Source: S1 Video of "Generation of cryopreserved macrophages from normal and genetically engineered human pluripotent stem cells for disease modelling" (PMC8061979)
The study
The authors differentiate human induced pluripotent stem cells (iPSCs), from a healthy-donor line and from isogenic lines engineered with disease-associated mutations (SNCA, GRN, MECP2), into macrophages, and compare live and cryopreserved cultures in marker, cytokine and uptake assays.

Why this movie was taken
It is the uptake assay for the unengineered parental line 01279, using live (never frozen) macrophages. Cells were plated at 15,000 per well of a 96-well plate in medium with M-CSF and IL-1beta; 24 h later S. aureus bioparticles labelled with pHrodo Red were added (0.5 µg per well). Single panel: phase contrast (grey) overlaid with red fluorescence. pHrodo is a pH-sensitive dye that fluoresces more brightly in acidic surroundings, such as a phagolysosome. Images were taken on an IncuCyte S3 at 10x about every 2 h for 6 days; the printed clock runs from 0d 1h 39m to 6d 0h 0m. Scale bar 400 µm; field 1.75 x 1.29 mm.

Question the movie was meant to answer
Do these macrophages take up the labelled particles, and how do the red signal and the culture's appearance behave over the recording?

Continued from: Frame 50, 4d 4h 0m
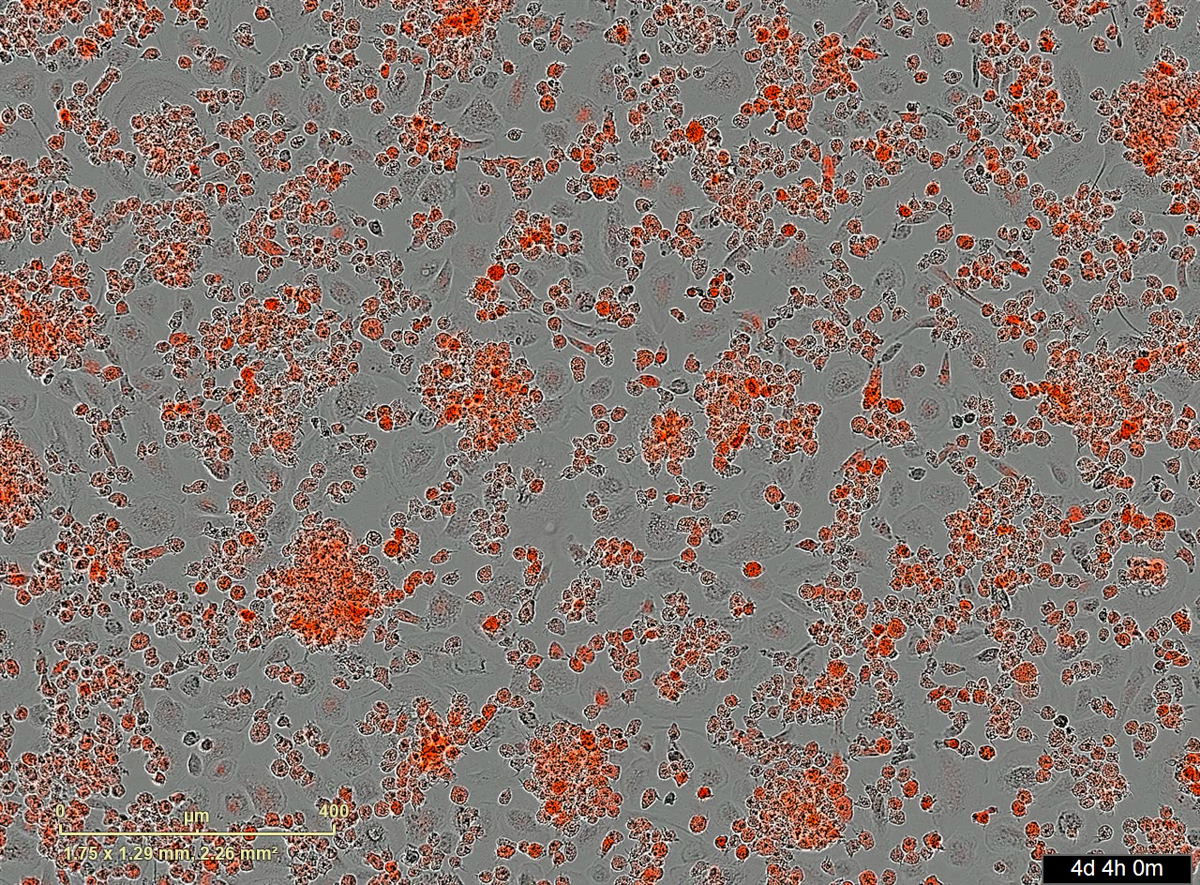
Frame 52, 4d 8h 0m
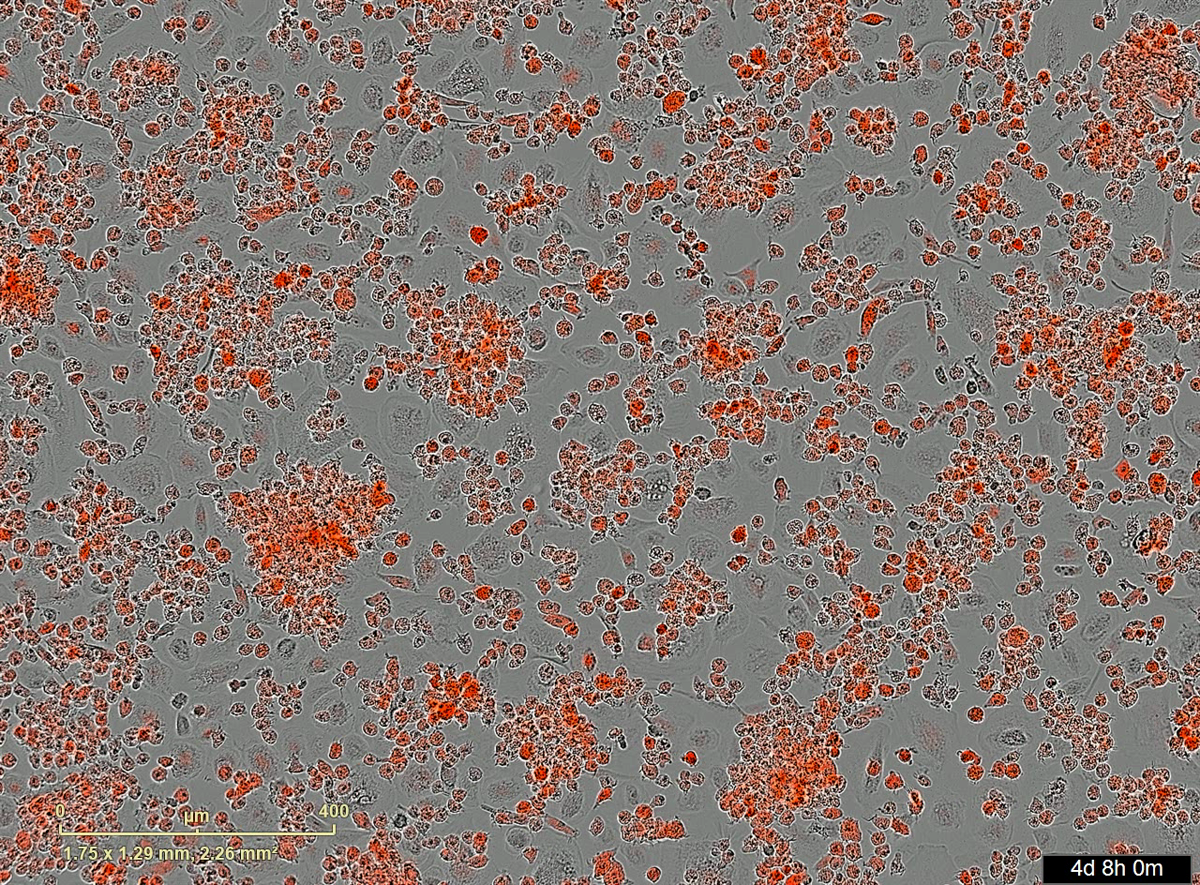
The macrophages are loosening their largest mound while others gather nearby, and acidic cargo persists throughout. Allowing for the field's shift, the compact mound built from the former strand elongates by 4d 6h, then broadens into an irregular, lobed mass with paler cells spilling below by 4d 8h. Its brightest pHrodo stays where cells remain most densely packed, consistent with stacking rather than new acidification.

Just below and right of the central mound, mostly after 4d 6h, scattered compact cells gather into a loose, pale group. The small neighbour right of centre stretches into a short chain, while the larger one separates into an upper knot and a lower group. The central mound persists.

Beside the new pale group, the broad cell that was vacuolated at 4d 2h and only granular by 4d 6h again holds clear phase-bright vesicles without strong pHrodo. At least one distant broad cell vacuolates at the same time while others do not, so focus is an unlikely cause and dynamic endosomes or macropinosomes are the better reading. Overall pHrodo shows no clear trend, with no mass death.

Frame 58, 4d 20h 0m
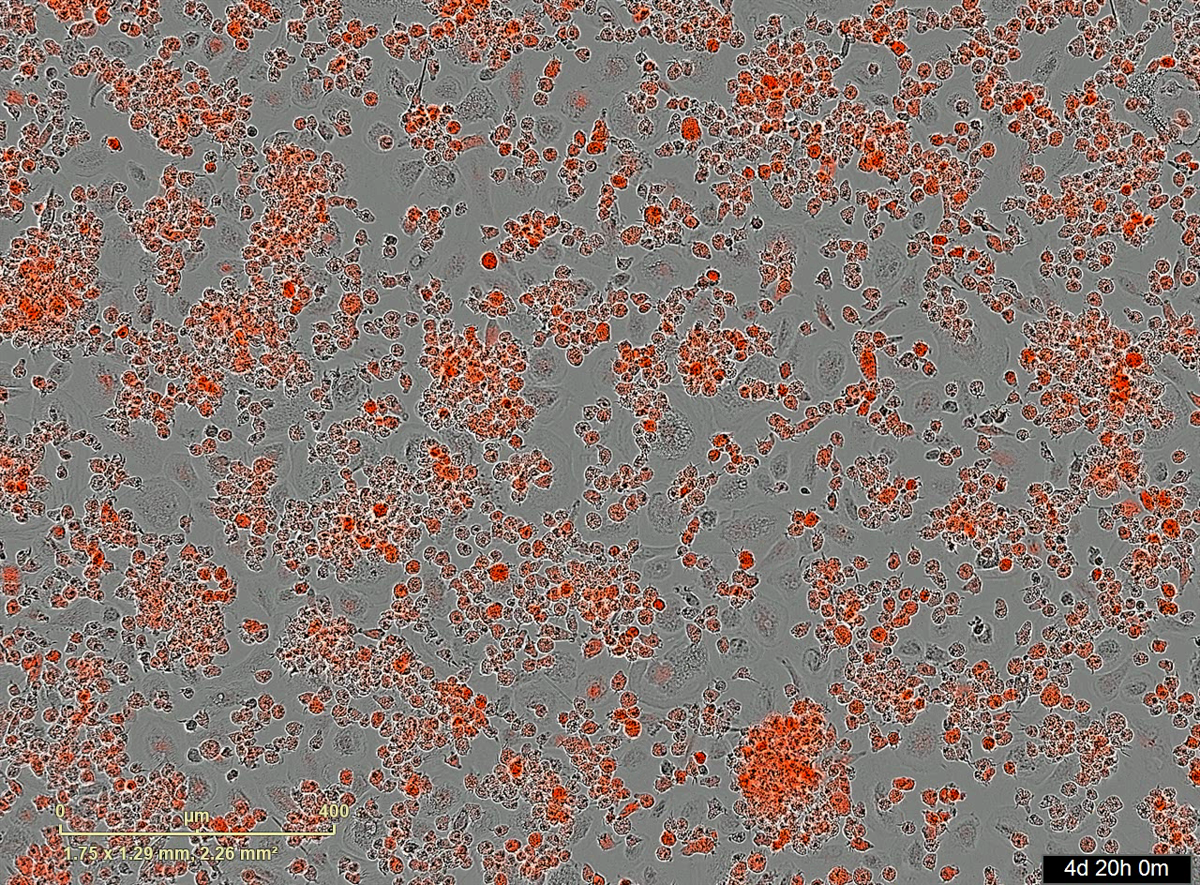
The macrophages disassemble their largest mound over 12 h while another, in the same medium, tightens and holds. The mound built from the former strand flattens and broadens by 4d 10h, opens into an irregular sheet by about 4d 14h, and separates into upper and lower groups by 4d 18h. Its bright core fades as it spreads, but individual cells stay outlined and labelled, which fits unstacking better than lost acidification.

Toward the lower right, a mound already forming instead draws into a dense, rounded body by about 4d 14h and persists. Local adhesion, perhaps reinforced by short-range chemokines, probably sets these opposite fates. The small bright knot to its left disperses by about 4d 14h, loose cells below the central mound merge into a broad group, and the central mound endures.

At 4d 14h phase-bright vesicles return, after fading, in the broad cell that showed them at 4d 2h and 4d 8h, and also appear in another broad cell, so individual cells vacuolate repeatedly and out of step. The field shows about 15% more compact cells, partly because the mound unstacks, and those outside groups look paler, while total pHrodo rises only slightly. There is no mass death.

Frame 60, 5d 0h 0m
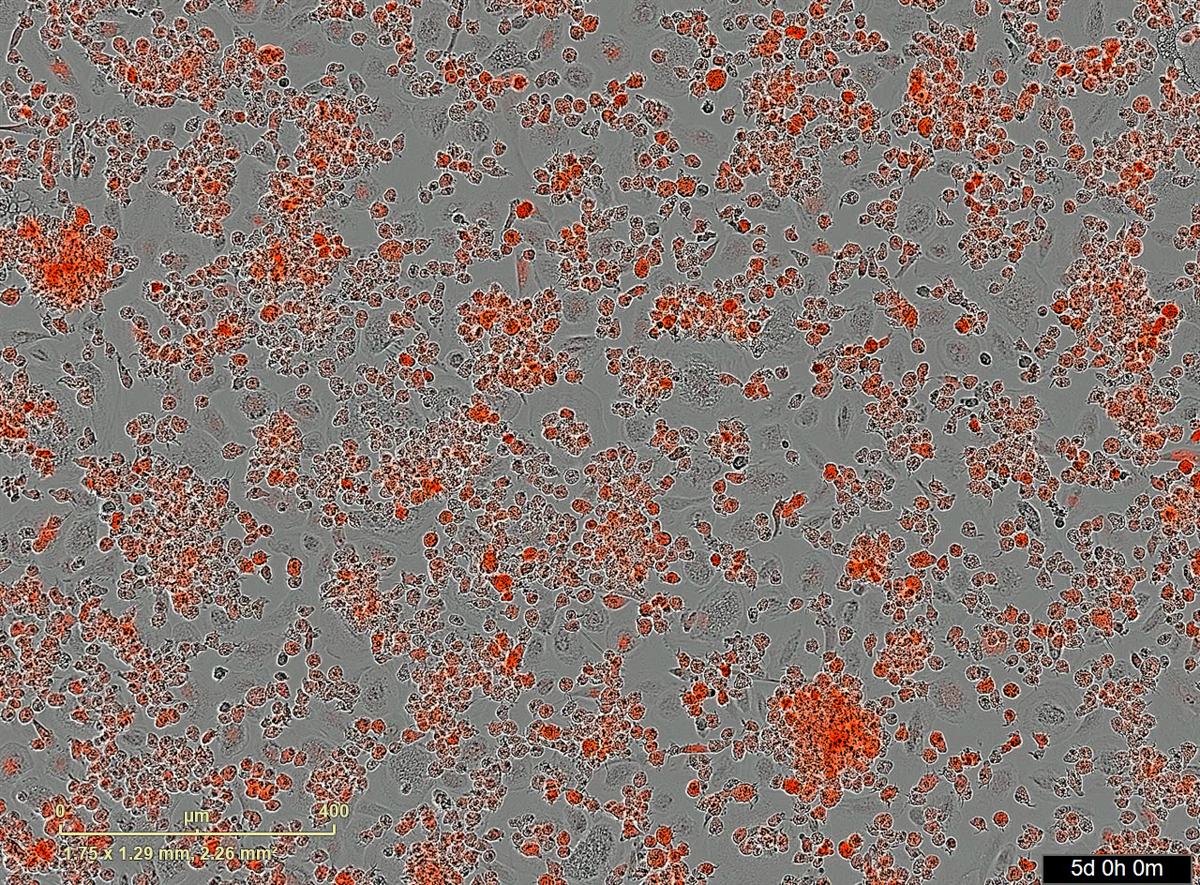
The macrophages split one large group and consolidate others, while their densest mound holds. Allowing for the field's shift, the mound toward the lower right stays compact and strongly labelled, so it has now lasted about 10 h. The left-edge mound draws into a tighter, rounder body by 5d 0h. Toward the upper right, a broad, irregular group thins from 4d 22h and parts into separate lobes. Just right of the central mound, two small groups loosen into a chain by 4d 22h, then pack into one short band. The broad group below the central mound gathers toward its right side. These mixed fates again favour local adhesion over a culture-wide cue.

Between groups, broad cells stay put, and two faint pHrodo patches among them keep their places for 4 h. These could mark slowly cleared acidic cargo within the thin cells, though their outlines do not prove it. Overall pHrodo shows no clear trend, with no mass death at five days.

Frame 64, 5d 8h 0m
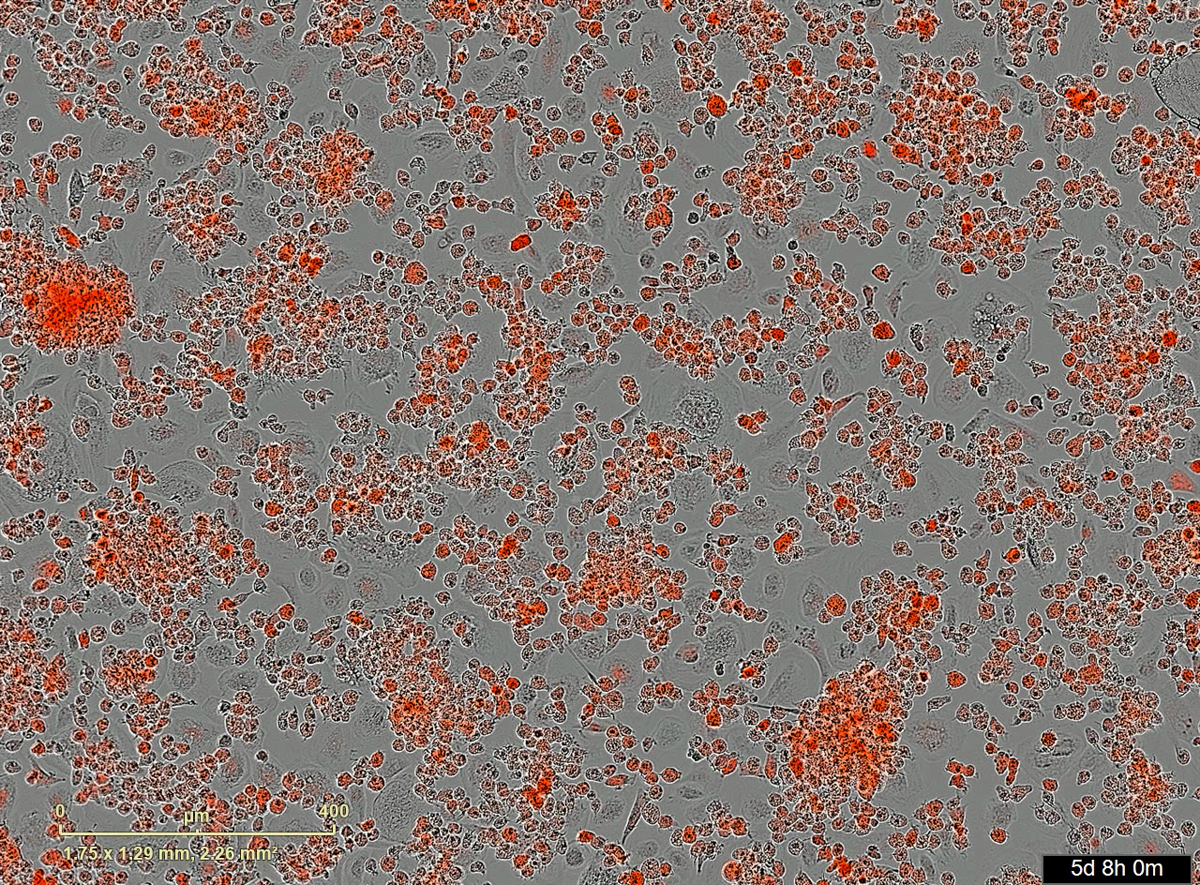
The macrophages break up a long-lived group while others grow, still holding acidic cargo. The central mound, present since day 3, stays packed until about 5d 4h, then spreads and by 5d 8h has parted into separate strands of outlined, labelled cells. Even this durable group was therefore reversible. The left-edge group has lasted longer still: it has loosened and tightened but kept the same site since about 1d 20h, and now broadens, probably by recruiting neighbours; its brighter core fits deeper stacking. The mound toward the lower right loosens and lengthens. Toward the upper right, the separated lobes gather again into a rounded mound by about 5d 6h.

From 5d 4h, fine spikes fringe a broad, thin margin beside the left-hand groups, probably filopodia or retraction fibres on an adherent cell adjusting its grip. Right of centre, one broad cell keeps coarse, largely pHrodo-poor vesicles from 5d 4h to 5d 8h, so vacuolation can outlast a single frame, making a momentary focus effect less likely. Overall pHrodo shows no clear trend outside the growing left-edge mound, with no mass death.

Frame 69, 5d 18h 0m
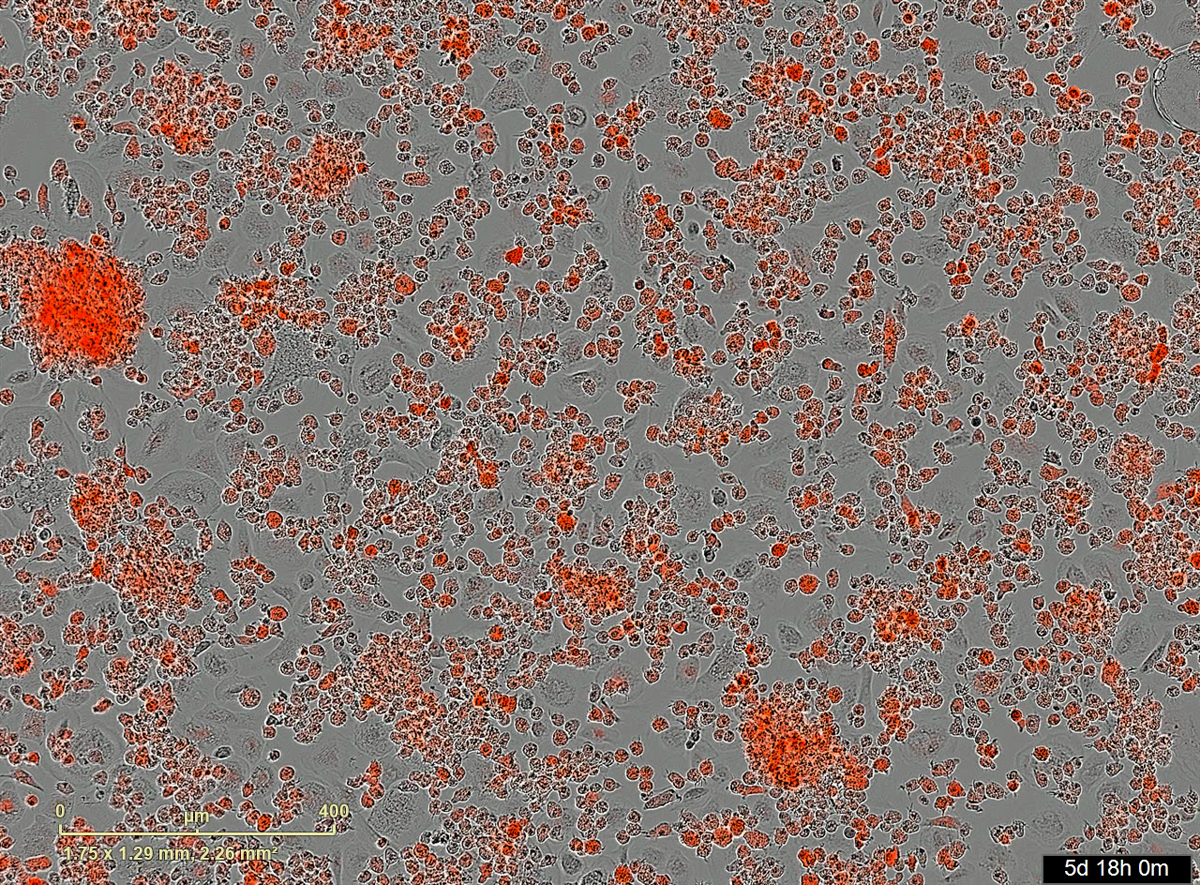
The macrophages concentrate into one growing mound while most other groups keep turning over. At the left edge, cells pile into a larger, rounder body from 5d 8h to 5d 18h: its bright area grows from about 16,500 to 27,000 square micrometres, and strong pHrodo spreads from a small core across nearly the whole mound. Deeper stacking of loaded cells probably explains this better than fresh acidification. The plastic around it clears in places, consistent with recruitment, although cells from beyond the field could contribute and individuals cannot be followed.

Toward the lower right, the other large mound spreads by 5d 12h, then retightens from 5d 14h, so loosening does not commit a group to dispersal. The rounded mound toward the upper right instead opens into a loose sheet. As the group beside the left-edge mound thins, a broad, granular cell is exposed beneath it from about 5d 16h, again showing mobile cells over a stationary layer.

Total pHrodo rises by about 5%, most of it within the left-edge mound, which comes to hold roughly a tenth of the field's signal. Elsewhere loaded cells remain outlined and little changed, with no mass death.

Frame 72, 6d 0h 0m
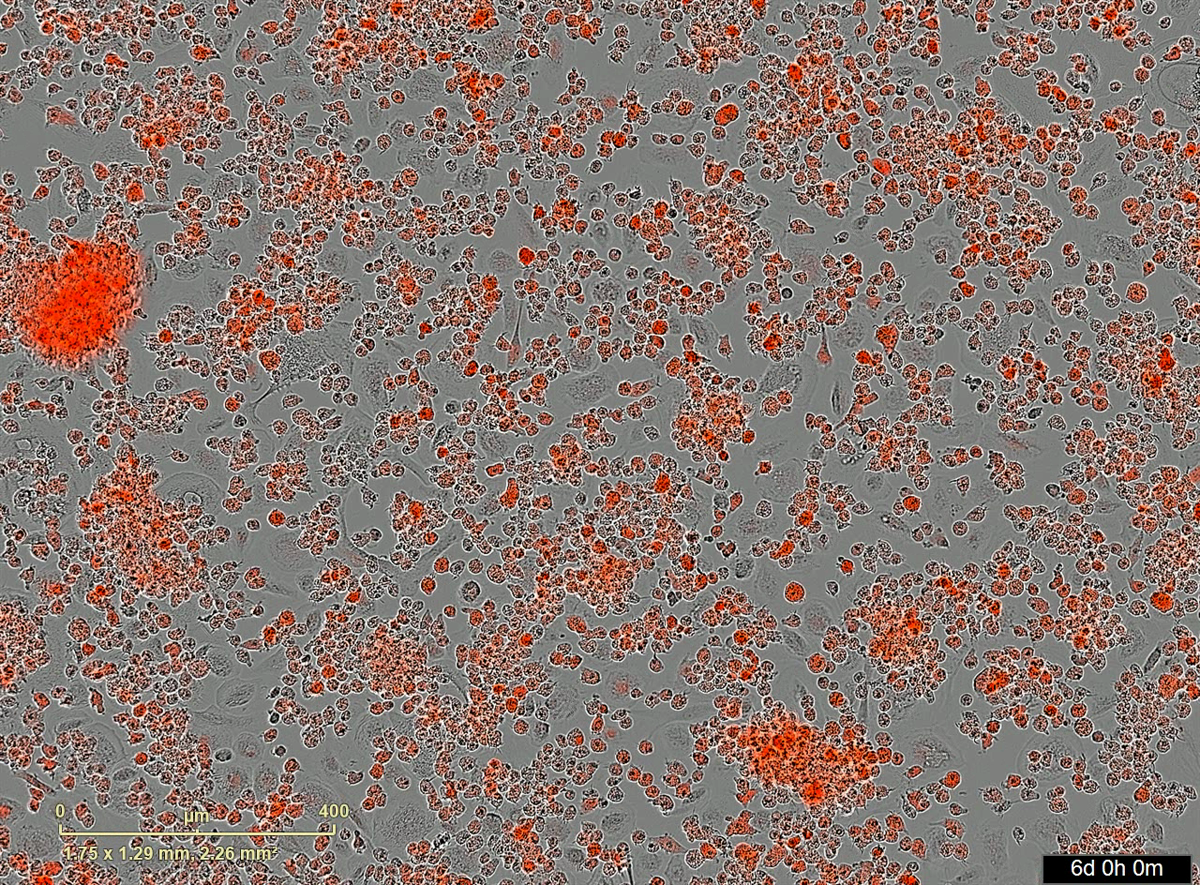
The macrophages end the recording loaded, acidic and still rearranging. The left-edge mound persists, and its pHrodo core intensifies and broadens by 5d 22h to 6d 0h. Its blurred margin suggests cells rising out of focus, which supports deeper stacking. Below it, two neighbouring lobes join into one elongated group by 5d 20h to 5d 22h. The mound toward the lower right is compact at 5d 22h but flattens and widens by 6d 0h, so turnover has not stopped.

Beside these groups, the broad granular cell is partly covered again, then re-exposed with a long, tapering process from 5d 22h. It is probably extending or retracting an adherent edge, so these "stationary" cells do remodel their shape.

Over six days, pHrodo per compact cell rose mainly within the first 12 h, peaked at about 32 h and then fell by roughly 40%, while compact cells about doubled and the field's total kept climbing slowly, in a culture that showed no mass death. The cells clearly took up and acidified particles. Cargo has therefore come to be shared among more cells, and because fine specks vanished from the medium after the first day, ingestion probably continued well past the early rise.

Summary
IPSC-derived macrophages engulf S. aureus particles into phagosomes, which acidify and make pHrodo brighten. At 1 h 39 min, signal was patchy, inside some round and spindle cells. It spread to about nine in ten compact cells by 18 h, with most of the rise before 12 h. Broad, thin cells stayed mostly dim and attached, and some became vacuolated repeatedly.

From about day 2 the culture changed slowly. Compact cells roughly doubled between 18 h and day 6, while the typical cell's pHrodo, highest at about 32 h, fell by some 40%. The field's total still rose by nearly half, part of it in one mound. Fine specks in the medium, probably free particles, stayed abundant through day 1 and were mostly gone by day 5.

Compact cells repeatedly gathered and separated, probably by crawling and reversible adhesion. The original pile dispersed by 28 h. A central mound lasted from about day 3 until 5d 4h, then parted by 5d 8h. A left-edge group kept its site from about 1d 20h and grew into an intensely labelled mound by day 6, probably largely by stacking. There was no mass death.

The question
The movie answers this largely yes. pHrodo lies within cell outlines at 1 h 39 min, is near-universal among compact cells by 12 to 18 h, and travels with cells as groups disperse. In mouse macrophages, free or surface-bound pHrodo S. aureus gave no signal, and blocking the proton pump abolished the signal from pHrodo E. coli (PMC5012892), so internal, acidified particles are the likely source. The early plateau was probably not caused by an exhausted supply, since specks remained; their later loss alongside a rising total suggests that uptake went on for days. The culture became more crowded, continually regrouped, and showed no mass death.

The companion movie of cryopreserved cells from the same line shows signal mainly in spindle and broad cells, without crowding, and its total falls by about half from 18 h to day 6. Sustained signal is therefore not automatic in this assay, though each condition is one well and starting densities differ. There are no particle-free wells or blocked uptake here, and the specks are not proven to be particles.

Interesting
1. Compact cells about double while each becomes paler. Division could dilute cargo; degradation, fading dye, or unlabelled cells settling or drifting into the field could also contribute. Stem-cell-derived macrophages are generally said to lack proliferative capacity (PMC11839195), yet the count starts near the plated density (15,000 cells spread evenly would give about 1,000 per field) and ends well above it. The cryopreserved well, and live SNCA and MECP2 wells, show no such increase. Confidence is high for crowding, low for division. Test with nuclear counts, EdU and per-cell pHrodo beside a pH-insensitive particle label.

2. Mounds form and dissolve out of phase in shared medium, yet the left-edge group keeps one site for four days. Local adhesion or short-range chemokines could set this. Confidence is high for reversibility, low for mechanism. Track sparsely labelled cells every few minutes while blocking integrins or chemokine receptors, with particle-free wells to test whether feeding matters.

3. Broad cells stay dim, and some show phase-bright, pHrodo-poor vesicles. One cell gained them at 4d 2h, 4d 8h and 4d 14h and lost them between, while other broad cells did not change in step, so focus is an unlikely cause. They may be a less phagocytic state using macropinocytosis, though thinness can dilute signal. Confidence is high for vesicles, low for identity. Test with dextran, LysoTracker, lipid dye and macrophage markers under confocal imaging.

